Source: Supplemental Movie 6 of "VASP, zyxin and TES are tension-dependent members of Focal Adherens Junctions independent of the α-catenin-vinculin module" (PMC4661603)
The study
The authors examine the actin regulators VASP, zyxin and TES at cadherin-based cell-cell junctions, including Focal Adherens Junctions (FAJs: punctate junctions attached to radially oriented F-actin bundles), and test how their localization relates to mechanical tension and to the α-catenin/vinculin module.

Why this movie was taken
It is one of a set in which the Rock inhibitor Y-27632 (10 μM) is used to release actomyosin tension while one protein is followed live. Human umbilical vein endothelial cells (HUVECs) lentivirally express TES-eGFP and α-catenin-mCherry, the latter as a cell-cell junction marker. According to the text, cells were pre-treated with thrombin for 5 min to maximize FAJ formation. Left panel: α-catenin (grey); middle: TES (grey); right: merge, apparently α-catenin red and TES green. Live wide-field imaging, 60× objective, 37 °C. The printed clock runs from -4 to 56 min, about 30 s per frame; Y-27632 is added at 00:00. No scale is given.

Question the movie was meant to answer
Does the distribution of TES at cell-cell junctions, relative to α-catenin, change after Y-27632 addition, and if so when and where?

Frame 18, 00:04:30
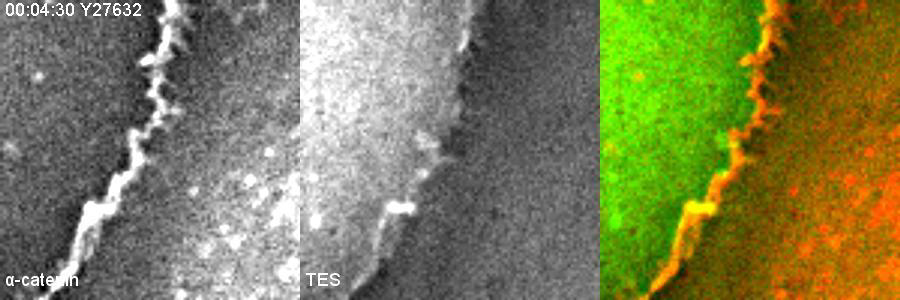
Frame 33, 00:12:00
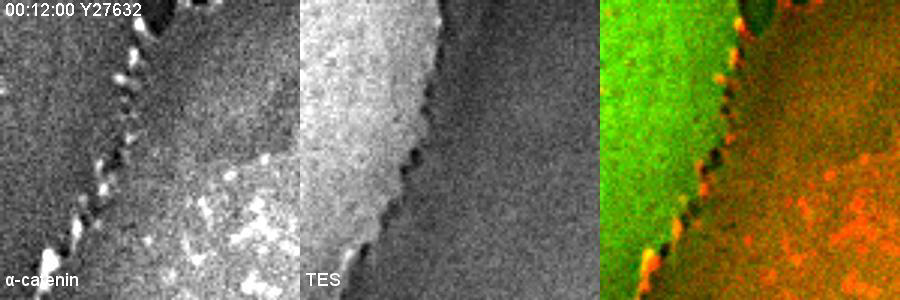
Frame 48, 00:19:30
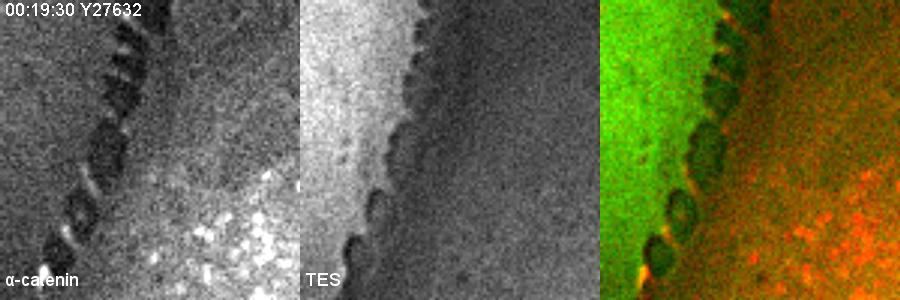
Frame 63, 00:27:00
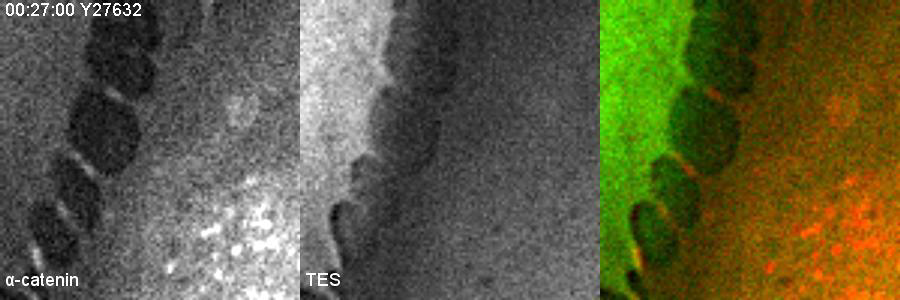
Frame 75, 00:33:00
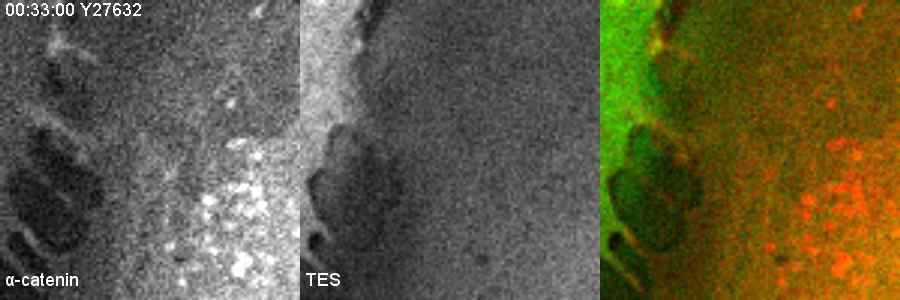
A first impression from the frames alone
A row of rounded gaps opens and coarsens although Rock is blocked. Seen: small openings dark in both channels appear between α-catenin puncta, round up, enlarge and merge as the contacts between them fail, leaving thin α-catenin strands. Known: Rock inhibition usually reduces endothelial gap formation by contraction. Inference: rounding between pinned anchors could come from membrane or cortical tension, from residual Rock-independent thrombin retraction, or from losing the cortical actin that supported the contact. Spacing may be inherited from the earlier FAJ teeth.

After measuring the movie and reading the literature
Relaxed vessel cells part through rounded holes
At one border between two blood-vessel cells, after a drug that relaxes their contractile machinery, the seam thinned and opened from about 11 minutes on into a row of oval holes that grew, partly merged and later disappeared; whether the drug or the earlier thrombin caused it is untested.

Controls that would settle the cause are missing: no border had Y-27632 without thrombin or a tracer, and a new row of holes opened in 1 of 4 Y-27632 movies. What follows is a description of one border, with a tentative cause.

Two endothelial cells, pre-stimulated with thrombin according to the Results, share a border when the Rock inhibitor is added. First the junction thins: α-catenin excess falls from 349k at addition to 209k at 6 min and 103k at 10 min, while left-cell signal stays steady until 18 min. The border breaks into puncta. Dark patches before about 10 min are halos, since TES there is high. From 11 min holes appear; their area grows from 203 px to about 9600 px at 27 min while objects fall from 10 at 13 min to 3. Faint strands remain, so merging is overcounted. The holes are oval. Through the largest, α-catenin is about half its value in either cell; TES is low only in the right half, and glow from the bright left cell probably fills the rest. Around 30-35 min ruffles and sheets cover the area, and the border leaves view.

The sister movies mostly speak against a general effect. With VASP and zyxin, borders smooth or holes close by 15.5 and 13.5 min, when this border already had holes. With vinculin and p120, slits precede the drug, then look rounder and many close, by eye; my segmentation found no clear area trend. Thrombin alone opened elongated gaps in 2 of 2 movies. So thrombin may have begun the opening.

My preferred account, about even odds, is that loss of contractile support weakens adhesion, contacts fail between stronger points and free edges bow back. The order of events is seen; cause, rounding force and openness to the medium are inferred. Whether anchors come from earlier teeth is undecided: pre-drug profiles matched at some times, but those at 3-6 min did not.

Fig. 4D prints this border at 10 min with small uncommented notches; the quantification stops before the holes grow, and the passages and legends I read do not discuss gaps. Nearest is PMC9675837, which reports more gaps and less bound cadherin in HUVECs under Y-27632. Relaxation-driven holes within single cells (PMC5490010) and gap closure by junctional lamellipodia (PMC7815704) are also known. What is left is one clear live example of a coarsening row of holes: a new case of a known kind.

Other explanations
1. Residual or Rock-independent thrombin retraction opens the gaps; Y-27632 at most changes their shape: about 25%. For: pre-treatment with thrombin for 5 min per the Results; both thrombin-only movies open gaps between strands (2 of 2); vinculin-movie slits precede the drug. Against: those gaps are elongated with bright TES- or zyxin-rich strands; these are oval and open after junctional TES is gone.
2. Pull by neighbours, or migration of the field: about 15%. For: the border drifts left and leaves view by about 40 min. Not separable with one border.
3. Cytoplasm-poor thin lamellae or fluid pockets, not through-holes: about 8%. For: no membrane dye or tracer; TES in the holes is not minimal. Against: α-catenin is uniformly low and both edges are scalloped.
4. Halo, bleaching or focus artefact: about 2% for the late holes. It does explain the dark flanks before 10 min.

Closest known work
Nearest: PMC9675837 (opened at passages): HUVECs with Y-27632 show boundary gaps, lower bound cadherin and higher gap density (its Fig. 5e-h, S8d, read as text, figures not seen). Same: cell type, drug, gaps. Left as new: one live border, after thrombin, where a serial row of oval holes between persisting α-catenin strands coarsens and is then covered; the passages read do not describe that.
PMC5490010 (opened at passages): holes through single endothelial cells open on actomyosin relaxation ('dewetting') and carry lamellipodia-like edges. Different: transcellular.
PMC7815704 (opened at passages): junction-associated lamellipodia close mediator-induced or spontaneous gaps.
PMC6497229 (opened at passages): mechanical gap model; no Rock-inhibitor passage returned.
PMC10959525 (not opened, abstract opening): RhoA inhibition and tunnel size.

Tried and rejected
Anchor inheritance, inconclusive: α-catenin profiles from -3 to 8 min against 12 and 15 min gave r 0.18-0.53. Some exceeded shifted profiles, for inheritance: from -1.5 min (r 0.39 and 0.40, lags -4 and 0, p<0.01), 0 min (0.41 and 0.43, lags -19 and 1), 1.5 min (0.39 and 0.53, p 0.019 and <0.01, lags 9 and 11). Profiles from 3, 4.5 and 6 min did not (p 0.25-0.71), though closer in time; from 8 min they did (p 0.038 and <0.01) but at lags 14 and -18, and the reversed control reached 0.54. Shifts are few and not independent, best lag was searched, so no p-value is trusted. I earlier called this 'no power'; 'inconsistent' is fairer. By eye the kymograph traces strands back to about 3-5 min.
A first threshold fragmented the holes, replaced in a check.
Segmentation of the vinculin movie did not isolate its slits (6597-11207 px, no clear trend). Median axis ratio 0.33-0.49 up to 7 min and 0.50-0.62 from 8.5 min is suggestive only.
Not tested: edge curvature, significance across cells.

